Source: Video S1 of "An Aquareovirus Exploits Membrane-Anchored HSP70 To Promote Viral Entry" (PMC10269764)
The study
The authors use grass carp cell lines to study how temperature affects infection by grass carp reovirus, a double-stranded RNA virus of fish, and test what HSP70 and the viral outer capsid protein VP7 do during infection.

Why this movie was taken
It follows tagged VP7 in living cells over time. Cells were co-transfected with two plasmids, one for VP7 fused to DsRed and one for HSP70 fused to EGFP; no virus is mentioned for this movie. The supplement says red marks VP7 (Video 1) and green marks HSP70 (Video 2). This file shows one orange-red signal over a transmitted-light view, so it is taken to be the VP7 channel. The main text calls the cells GCO (grass carp ovary), the supplement CIK (grass carp kidney); which is unsure. Single panel, Nikon confocal system, one picture per 15 min; no clock is printed and the time since transfection is not given. Scale bar 20 µm.

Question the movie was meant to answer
Where is the VP7 signal in the cells, and does its distribution change over time, and if so how?

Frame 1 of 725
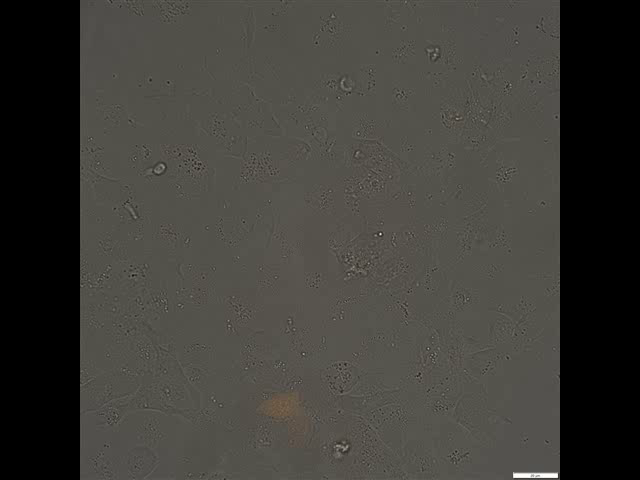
The system is a monolayer of grass carp cells making one viral protein without the virus. VP7 is an outer capsid protein of grass carp reovirus; in infection it joins VP5 in the shell around the core, and reoviruses generally assemble in cytoplasmic inclusions organised by viral nonstructural proteins. Here transfected plasmids are the only stated viral source, so host transcription, ribosomes and chaperones govern what VP7-DsRed does. HSP70 normally binds exposed hydrophobic stretches and helps proteins fold or be cleared; HSP70-EGFP is co-expressed but not visible in this channel. The experiment asks whether VP7 stays dispersed, gathers into bodies or changes compartment. DsRed matures slowly and forms tetramers, so signal lags synthesis and clustering could partly reflect the tag.

At the start, most cells are flat and well spread, with refractile granules, probably lysosomes and lipid droplets, clustered around pale nuclei. A few rounded bodies may be dying cells or debris. Clear VP7 signal is confined to one patch, with a dimmer extension that may be a second cell or a thinner part of the same one, consistent with few cells expressing it detectably. The signal is weak and smooth, without distinct puncta, suggesting dispersed VP7, although its nuclear or cytoplasmic location cannot yet be resolved.

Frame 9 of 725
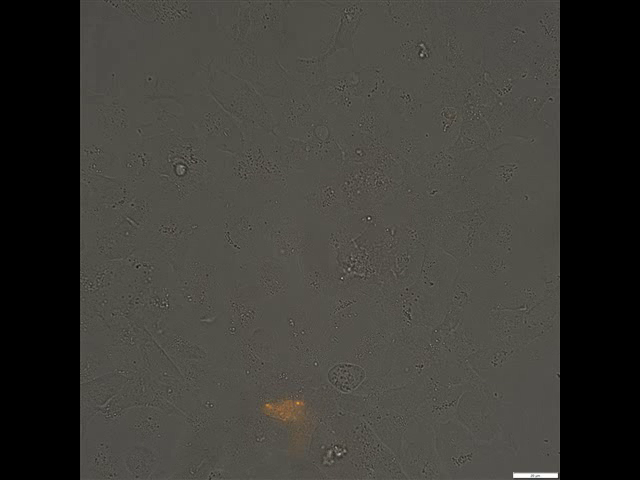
VP7 is beginning to concentrate into discrete bodies in the brighter expressing cell while its signal rises. The signal was stronger but still smooth partway through the interval. It then became grainy, with compact foci roughly 1–2 µm across at two ends of the bright patch and diffuse VP7 remaining between them. The dimmer extension stays smooth, which fits clustering that depends on local concentration, though it may simply be thinner or out of focus.

Continued synthesis and DsRed maturation probably explain the brightening. The foci could be VP7 self-association, misfolded protein awaiting chaperones, vesicles that have taken up the fusion, or tetramer-driven clumping. With no virus mentioned, they should not be called viral factories. Sharper focus may exaggerate their appearance.

Neighbouring cells remain motile: one has stretched out a long tapering process. The granule-filled cell beside the VP7 patch now has a smooth, distinct oval outline, perhaps from rounding up, but it shows no VP7 signal.

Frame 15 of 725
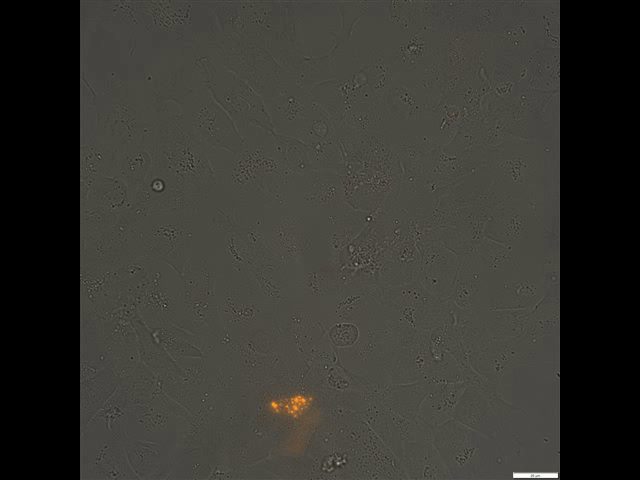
VP7 in the brighter cell has largely shifted from a dispersed to a condensed state. The two initial foci have become about a dozen bright, rounded bodies, about 1–3 µm across, filling the patch, and the haze between them has faded. That pairing suggests the bodies drew in VP7 already present, while continued synthesis or DsRed maturation made them brighter. The change falls between two successive pictures; the companion HSP70 recording of this same field has one more picture here, so about 30 min probably passed, still a fast conversion.

The dimmer area remains smooth and now looks more separate, probably a second cell expressing less VP7. The contrast fits a concentration threshold for self-association or aggregation, and makes a focus change alone a weaker explanation. However, the companion recording shows this dimmer cell holding more HSP70-EGFP than its neighbour, so chaperone binding could also be keeping its VP7 dispersed. Vesicular uptake and tag-driven clumping remain possible, and no nuclear boundary is visible to place the bodies.

Where one granule-filled oval cell stood nearby, two granular bodies now appear joined by a thin strand. Division is possible, but no mitotic stages were seen, so migration or retraction could also explain it.

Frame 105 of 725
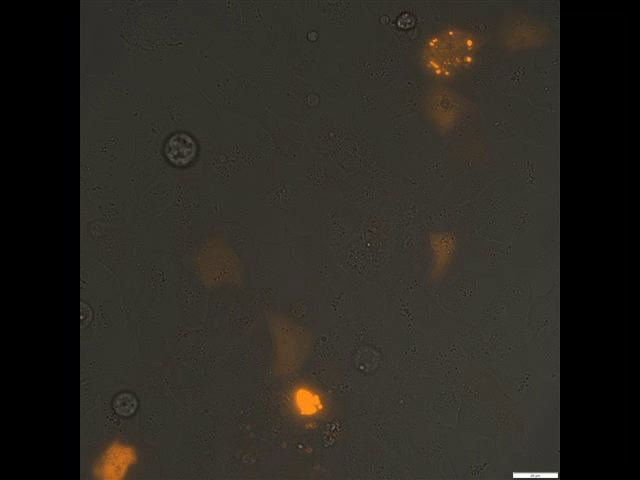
VP7 in the first cell has gathered from many bodies into one dominant mass, about 10 µm across, with a few small satellites. Most of this merging came early, and the mass then persisted. Fusion of fluid condensates, collection into an aggresome-like deposit or packing as the cell contracted could each explain it; saturated signal may hide boundaries inside the mass.

More transfected cells now carry detectable VP7, probably as synthesis and DsRed maturation catch up. Most show diffuse signal, but one brightened smoothly, then late in the interval rounded and formed foci mainly near its edge. This second case supports a dispersed-to-condensed sequence. However, a brighter cell stayed largely diffuse before contracting, so signal level alone may not set the threshold; cell shape or stress may contribute.

The original dim cell broke into weakly labelled fragments without forming comparable bodies, suggesting death. The unlabelled granular pair also became irregular and faded from view, making my earlier suggestion of division less likely.

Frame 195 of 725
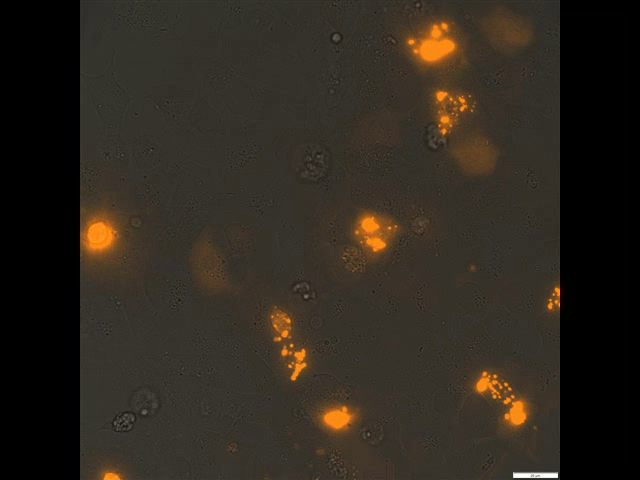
VP7 now condenses in one cell after another, making this a repeatable sequence. At least four cells that had been smoothly labelled developed small bodies, which grew as the haze faded. In the uppermost cell, the peripheral foci enlarged, became fewer and left one mass about 16 µm across with satellites. That suggests coalescence plus continued VP7 supply, though saturation could make touching bodies look fused.

The elongated cell formed foci while still spread and after only dim diffuse signal, so rounding is not required, weakening my earlier suggestion about shape. Other cells stayed diffuse despite similar or brighter signal, so chaperone capacity, cell thickness or DsRed maturation may shift the threshold. This cell gathered VP7 at both ends, with small bodies between; a single aggresome at the microtubule-organising centre would not readily explain that.

One weakly labelled cell rounded and faded without forming bright bodies, probably dying, while the original mass persists.

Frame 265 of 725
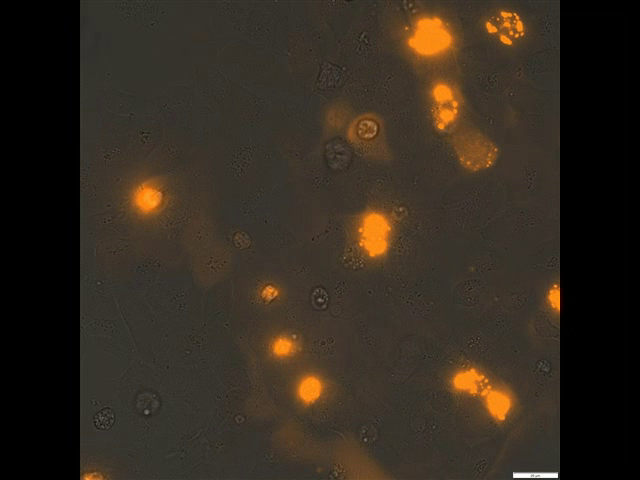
VP7 repeats its transition in two more cells, and the stages are clearest in the upper-corner cell. This cell brightened smoothly, then dotted its margin with small bodies; these became fewer and larger as the haze faded and the cell contracted. Its diffuse neighbour changed only late, with fine bodies along one edge while most VP7 remained dispersed. Together they suggest nucleation, then growth from the dispersed pool and merging. Several later bodies are irregular rather than round, so they are probably viscous or partly solid, not freely flowing droplets.

In the older cells, VP7 consolidates further: the uppermost mass absorbs its satellites and the central cell's two masses join, though saturation hides internal boundaries. The lower elongated chain proves to be two cells in contact, which now contract and part. The upper one, a dimmer neighbour that formed its own foci and then pressed against the chain, becomes a small granular body; the lower one gathers its bodies into a compact mass. In the companion HSP70 recording they differ too, with HSP70-EGFP smooth in the upper cell and gathered in foci in the lower. The upper cell may be dying as it shrinks.

Condensation is still not universal: one dim cell becomes two-lobed and fainter without bodies, perhaps through spreading or dilution.

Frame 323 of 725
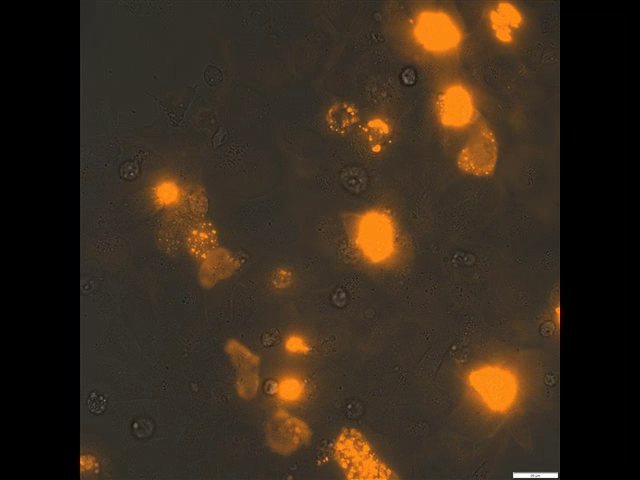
VP7 condenses in a new wave of cells, so several that looked resistant were only delayed. Both diffuse cells of the upper-central pair convert, one soon after the other: bodies appear and the haze nearly vanishes, implying that they draw on the dispersed pool. In the second, the bodies ring a dark interior, perhaps the nucleus, which would place them in the cytoplasm. The large cell at the lower edge brightens smoothly, then quickly fills with bodies throughout, so nucleation is not limited to the margin.

In the left cluster, one cell condenses while its adjoining neighbour stays diffuse though comparably bright. The cell touching the upper mass also keeps small bodies within a persistent haze. Expression level alone therefore probably does not set onset or pace; chaperone capacity or VP7 folding state might contribute.

Older deposits consolidate: the lower-right pair becomes one mass, although saturation hides whether they truly fused. The shrunken granular body loses signal, consistent with death or VP7 loss.

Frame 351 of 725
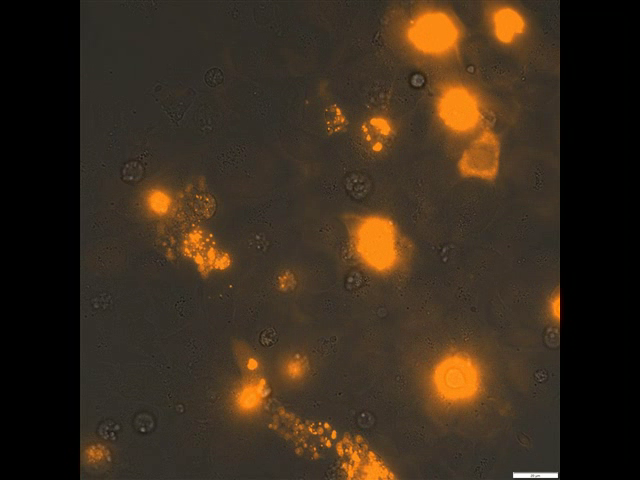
VP7 condensation now reaches most of the remaining holdouts. In the left cluster, the diffuse neighbour first spreads into a dimmer, star-like shape, then abruptly fills with bodies that pack together as it contracts. Its resistance was therefore only delay, and condensation began despite apparently lower brightness, further weakening a simple concentration threshold. The lower elongated cell forms bodies at one end before contracting, while the rounded cell below becomes fully granular and then stretches out, so cells carrying bodies can still change shape.

The cell touching the upper mass stays only partly converted. Late in the interval its marginal bodies lose contrast and the cell looks smoother around a paler centre, probably the nucleus, although faint points remain at its edge. Dissolution, shrinkage of the bodies or a small focus change could each explain this, so a reversal is not shown.

Late deposits keep consolidating: the upper-corner bodies become one mass. The lower-right cell rounds and shifts as a circular outline about 9 µm wide sharpens within its VP7 signal. HSP70-EGFP in the companion recording draws into a compact round body at that place, so the circle is probably the rounded cell body. The ring in the later-converting upper-central cell shrinks, and a small lower mass fades, possibly through death.

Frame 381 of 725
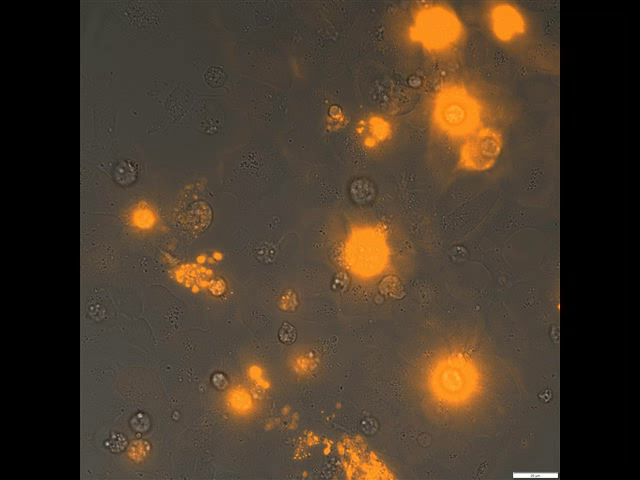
VP7 stays condensed in most labelled cells, and the main change is now in the cells themselves, which contract or break up around their deposits. The lower chain of bodies breaks apart progressively, leaving dim, separate bodies about 3–4 µm across beside a still bright cluster. Those bodies keep their outlines as their surroundings fall apart, so they are probably fairly solid or membrane-bound; cell death is likely but not directly reported. In the left cluster, VP7 bodies regroup without becoming one mass, beside a granular round compartment that becomes distinct, so consolidation is slow or incomplete there.

The cell touching the upper mass keeps fine VP7 points along its margin within a bright haze, so its early bodies were not simply dissolved. It contracts and brightens while a granular round body, first seen just outside it, comes to lie over it; that body carries no HSP70-EGFP in the companion recording and looks like a separate sphere, not a compartment of this cell.

A circle about 10 µm wide also emerges in the upper mass, like the one in the lower-right cell. Here HSP70-EGFP fills the same round body, so the carrier cell itself has probably shrunk and rounded inside the glow of its deposit.

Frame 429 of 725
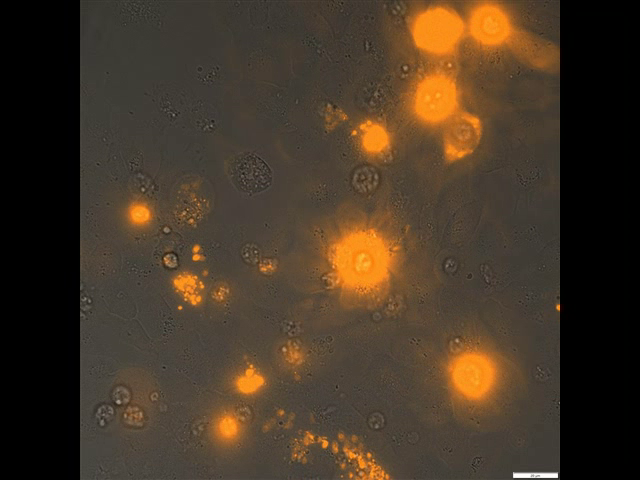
VP7 deposits now outlast the cells that made them. The lower chain thins into separate, rounded bodies that do not fuse, and in the companion HSP70 recording its large cell loses its HSP70-EGFP within a few pictures near the end. The upper mass loses its HSP70-EGFP around mid-interval as its round, granular cell body breaks up. VP7 stays bright in both places, so membrane failure that releases soluble protein but leaves the VP7 deposit is likely.

Elsewhere VP7 keeps consolidating. In the first-converting upper-central cell, several bodies draw into one rounded mass about 12 µm across by mid-interval and then hold, with a few satellites left. The uppermost deposit also rounds up, so VP7 may still rearrange slowly, although contraction of the cells could pack it too. The left cluster remains many distinct bodies. The cell touching the upper mass shows small VP7 points along its margin again, clearest early on, which favours focus over dissolution for their earlier fading.

Circular structures about 10 µm wide emerge in the central and upper-corner cells as well. HSP70-EGFP occupies those cells too, so the circles probably mark rounded cell bodies, perhaps with the nucleus.

One rounded body without obvious VP7 abruptly blebs and collapses, probably dying, while a flat unlabelled cell contracts into an oval. Cell damage and rounding therefore need not depend on visible VP7.

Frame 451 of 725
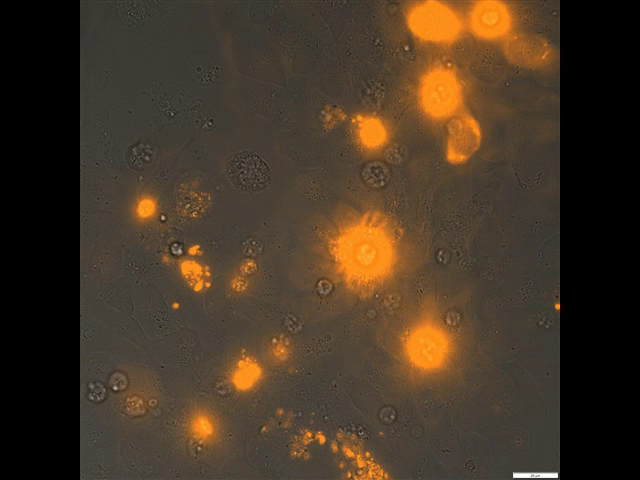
VP7 remains condensed, while carriers shift position and some deposits still merge. The lower-right cell is displaced about 25 µm with its load, mostly in a mid-interval burst when it briefly elongates before rounding again. Its inner circular structure moves too. HSP70-EGFP in this cell is already weak and granular in the companion recording and disappears in a single picture at the end, while VP7 stays bright. Drift of a rounded, loosely attached and dying cell is therefore more likely than active migration.

In the left cluster, VP7 goes from many distinct bodies to a larger irregular mass with fewer satellites, so consolidation there was slow rather than arrested; HSP70-EGFP still fills this cell, which suggests it is intact. The lobed deposit in the lower-central cell also becomes one rounder mass. Fusion or packing could explain both. The lower chain barely changes.

In the cell touching the upper mass, the granular body shifts to the edge late while VP7 still borders a paler interior, so the body lies over the cell and the paler centre is a separate feature, probably the nucleus. Beside the upper-corner cell, a diffuse extension resolves into an oval with bright streaks, probably a separate cell contracting.

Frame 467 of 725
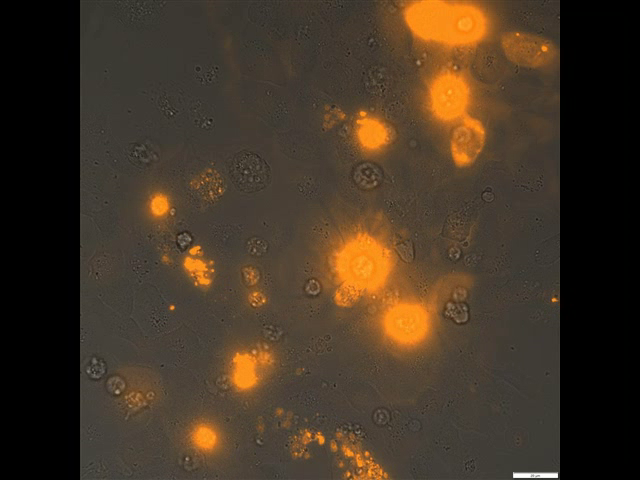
VP7 condensation starts again in the oval cell beside the upper-corner cell. Its streaks resolve early into a few compact foci, and by the end one is dominant while the rest of the cell stays dimly diffuse. That looks like a late, sparse nucleation, perhaps because little VP7 is available to feed it.

Labelled cells also move into contact. The upper-corner cell slides roughly 11 µm, carrying its inner circle, until its signal joins the uppermost mass. Aquareoviruses do fuse cells, but through the nonstructural protein NS16, which is not stated to be present here. Saturation hides any boundary, so contact or overlap is more likely than fusion. The lower-right deposit makes another early jump of about 14 µm, then slows; its cell has already lost its HSP70-EGFP, so this is probably passive drift of a remnant still holding condensed VP7.

Below the central cell, a faint granular sheet gains a sharp outline and contracts into a compact lobe, probably a weakly expressing neighbour or a retracting part of that cell. Near the lower-right deposit, a body without clear VP7 elongates and then becomes knobbly; blebbing, death or a change of shape in a living cell could each look like this.

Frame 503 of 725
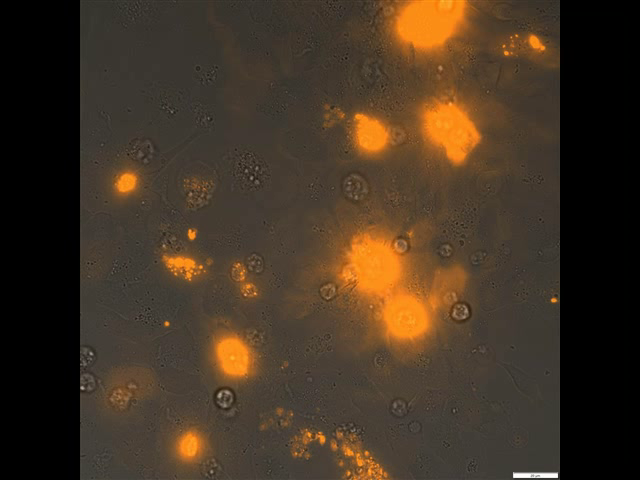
The oval cell beside the upper-corner cell now completes its VP7 condensation: small foci multiply, the haze fades, and one elongated body remains with scattered satellites. My guess that little VP7 was available to feed them was probably too cautious. Deposits elsewhere follow different fates. In the lower-central cell, the main deposit and its granular lobe become one oval mass, mostly late. The left cluster does the opposite, spreading out and leaving a body behind, so its apparent consolidation was at least partly packing.

The central cell loses its inner circle late, and within about two pictures its HSP70-EGFP vanishes from the companion recording while VP7 stays bright. Membrane failure is the likely cause, with the VP7 deposit left in place.

The cell touching the upper mass brightens as the two draw together; two circles remain visible in the joined signal, favouring contact or overlap over mixing. The small VP7 deposit at left shifts about 17 µm, but its cell lost HSP70-EGFP much earlier, so drift is more likely than crawling.

Death still occurs without visible VP7: a large granular cell swells a pale bleb, which fades, leaving granules, probably lysis. The knobbly body near the lower-right deposit becomes smooth and round, which argues against its death.

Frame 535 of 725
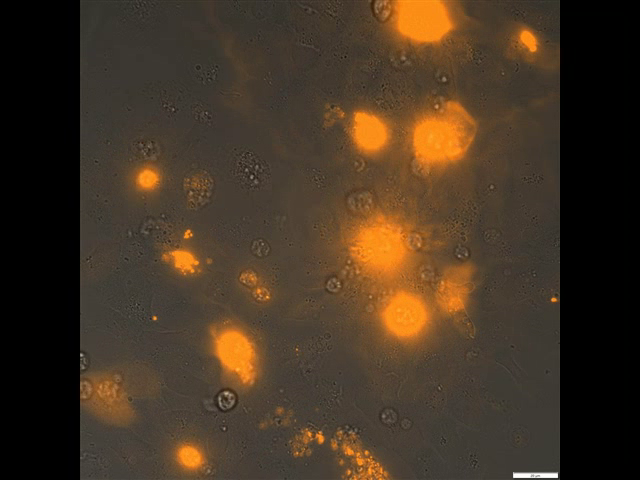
VP7 finishes condensing in the oval cell beside the upper-corner cell: its satellites vanish abruptly midway, leaving one elongated body, so they probably joined it, although dispersal or loss of focus is possible. In the lower-central cell, a granular lobe reappears early and persists. The single oval mass I described there was therefore at least partly packed or overlapping bodies, not complete fusion.

The joined signal of the two upper cells resolves into a bright rounded mass and a dimmer, angular flank, again favouring contact over mixing. The small VP7 deposit at left reverses course and travels back about 13 µm; wandering to and fro in a body long without HSP70-EGFP fits passive motion better than crawling.

Beside the lower-right deposit, the smooth round body reaches a dim VP7 patch and loses its outline as a coarse, labelled patch and a clear, elongated protrusion appear. Weak HSP70-EGFP fills the protrusion as well in the companion recording, so it is probably an intact cell changing shape. Far left, a diffuse VP7 cell spreads into a broad sheet without bright bodies. The central deposit dims only at the end; its cell has already lost HSP70-EGFP, so the deposit may be lifting out of focus, but VP7 loss is not yet excluded.

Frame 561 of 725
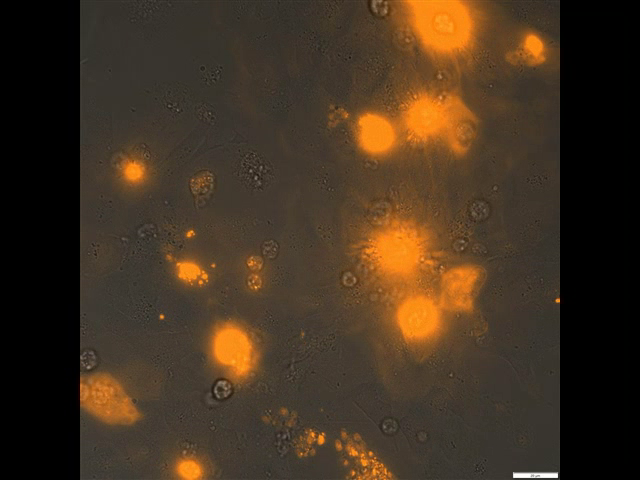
VP7 stays condensed in the older deposits, while carriers that had seemed to merge turn out to be separate. The bright mass and angular flank that looked joined come apart: late in the interval the mass shifts about 10 µm and the flank is left with its own granular circle, good evidence for contact, not fusion. The mass gains a streaky fringe like the central deposit's. Both had already lost HSP70-EGFP, so glow from a rounded remnant lying out of focus is more likely than retraction fibres of a living cell.

Beside the lower-right deposit, the coarse patch loses its clear protrusion early, then becomes a compact, brighter, angular cell. The central deposit brightens again, so its earlier dimming was not lasting VP7 loss.

The far-left cell contracts from its broad sheet and brightens with a mottled texture but forms no bright bodies; VP7 crowding alone has not yet triggered condensation there. The upper-right elongated body gains dim, granular lobes at the end, perhaps contracting cytoplasm or blebs.

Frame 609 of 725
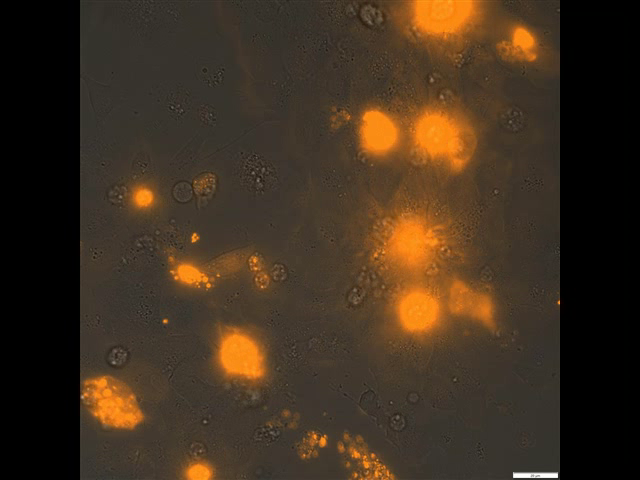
VP7 finally condenses in the far-left cell, so its smooth state was only a delay. After contracting, this cell first shows a few bodies near its upper margin. More then appear around the edge and through the interior, growing to roughly 2–5 µm while the signal between them stays substantial. This fits nucleation followed by growth or merging, with the dispersed pool not yet used up. Crowding during contraction may have helped, as could slow VP7 accumulation or limited chaperone capacity.

A new, weakly labelled cell emerges between the left cluster and the granular pair, then stretches into a spindle with finely grained VP7, probably late expression becoming detectable. The angular cell beside the lower-right cell changes shape repeatedly but stays without bright bodies, so shape change alone does not trigger condensation.

The central cell dims strongly, then partly recovers as granules around it remain sharp, favouring movement out of focus over VP7 loss. A clear sphere about 9 µm wide appears beside the granular oval cell at left, possibly a membrane bleb.

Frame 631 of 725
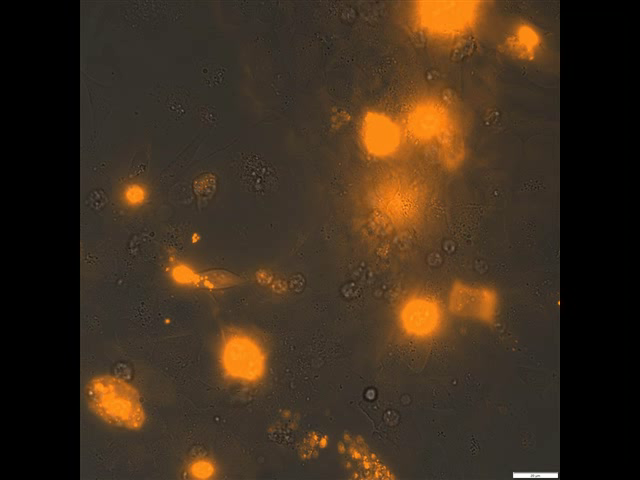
VP7 in the far-left cell now moves from many bodies toward consolidation. The larger bodies gather into an irregular bright mass in the middle of the cell, with small ones left near the edge, while the cell draws into a smoother oval. Dimmer VP7 persists between them, so merging has begun before the dispersed pool is exhausted, although closer packing could look similar.

The central deposit shifts about 18 µm toward the upper pair, mostly in one early burst, and loses its streaky fringe. Sharp granules show through its broad glow, so it probably lies above the focal plane; its cell lost HSP70-EGFP long before, so detachment and drift are more plausible than crawling, and its dimness again need not mean VP7 loss.

The spindle cell shortens against the left cluster, and the angular cell becomes four-cornered; neither forms clear bright bodies, so shape change remains insufficient to trigger condensation. The clear sphere beside the granular oval cell fades, which fits a bleb collapsing or retracting, but that cell persists.

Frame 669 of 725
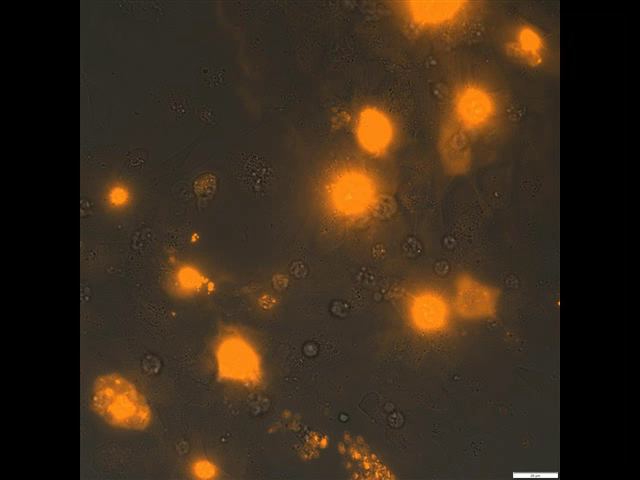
VP7 in the central cell was out of focus, not lost: after one nearly dark moment the cell brightens again into a compact mass as sharp as its neighbours. This cell does not crawl along a path. It swings around a granular body that stays beside it, briefly touches the upper-central mass, drops back about 27 µm, then shifts again. That fits a rounded, loosely tethered cell, probably stirred passively, and its VP7 stays condensed throughout.

The other bright mass nearby jumps roughly 19 µm late and leaves the dim flank as a separate oval cell with its own granular circle, confirming contact rather than fusion.

In the far-left cell, the signal between bodies becomes patchier around the central mass, suggesting VP7 is still draining from the dispersed pool, though small rounded bodies remain unmerged. The spindle cell is no longer distinguishable beside the left cluster; overlap, retraction or dimming could explain that. The angular cell becomes star-shaped but still lacks bright bodies. The scattered VP7 bodies in the lower chain hold their positions, as expected for stable, attached remnants.

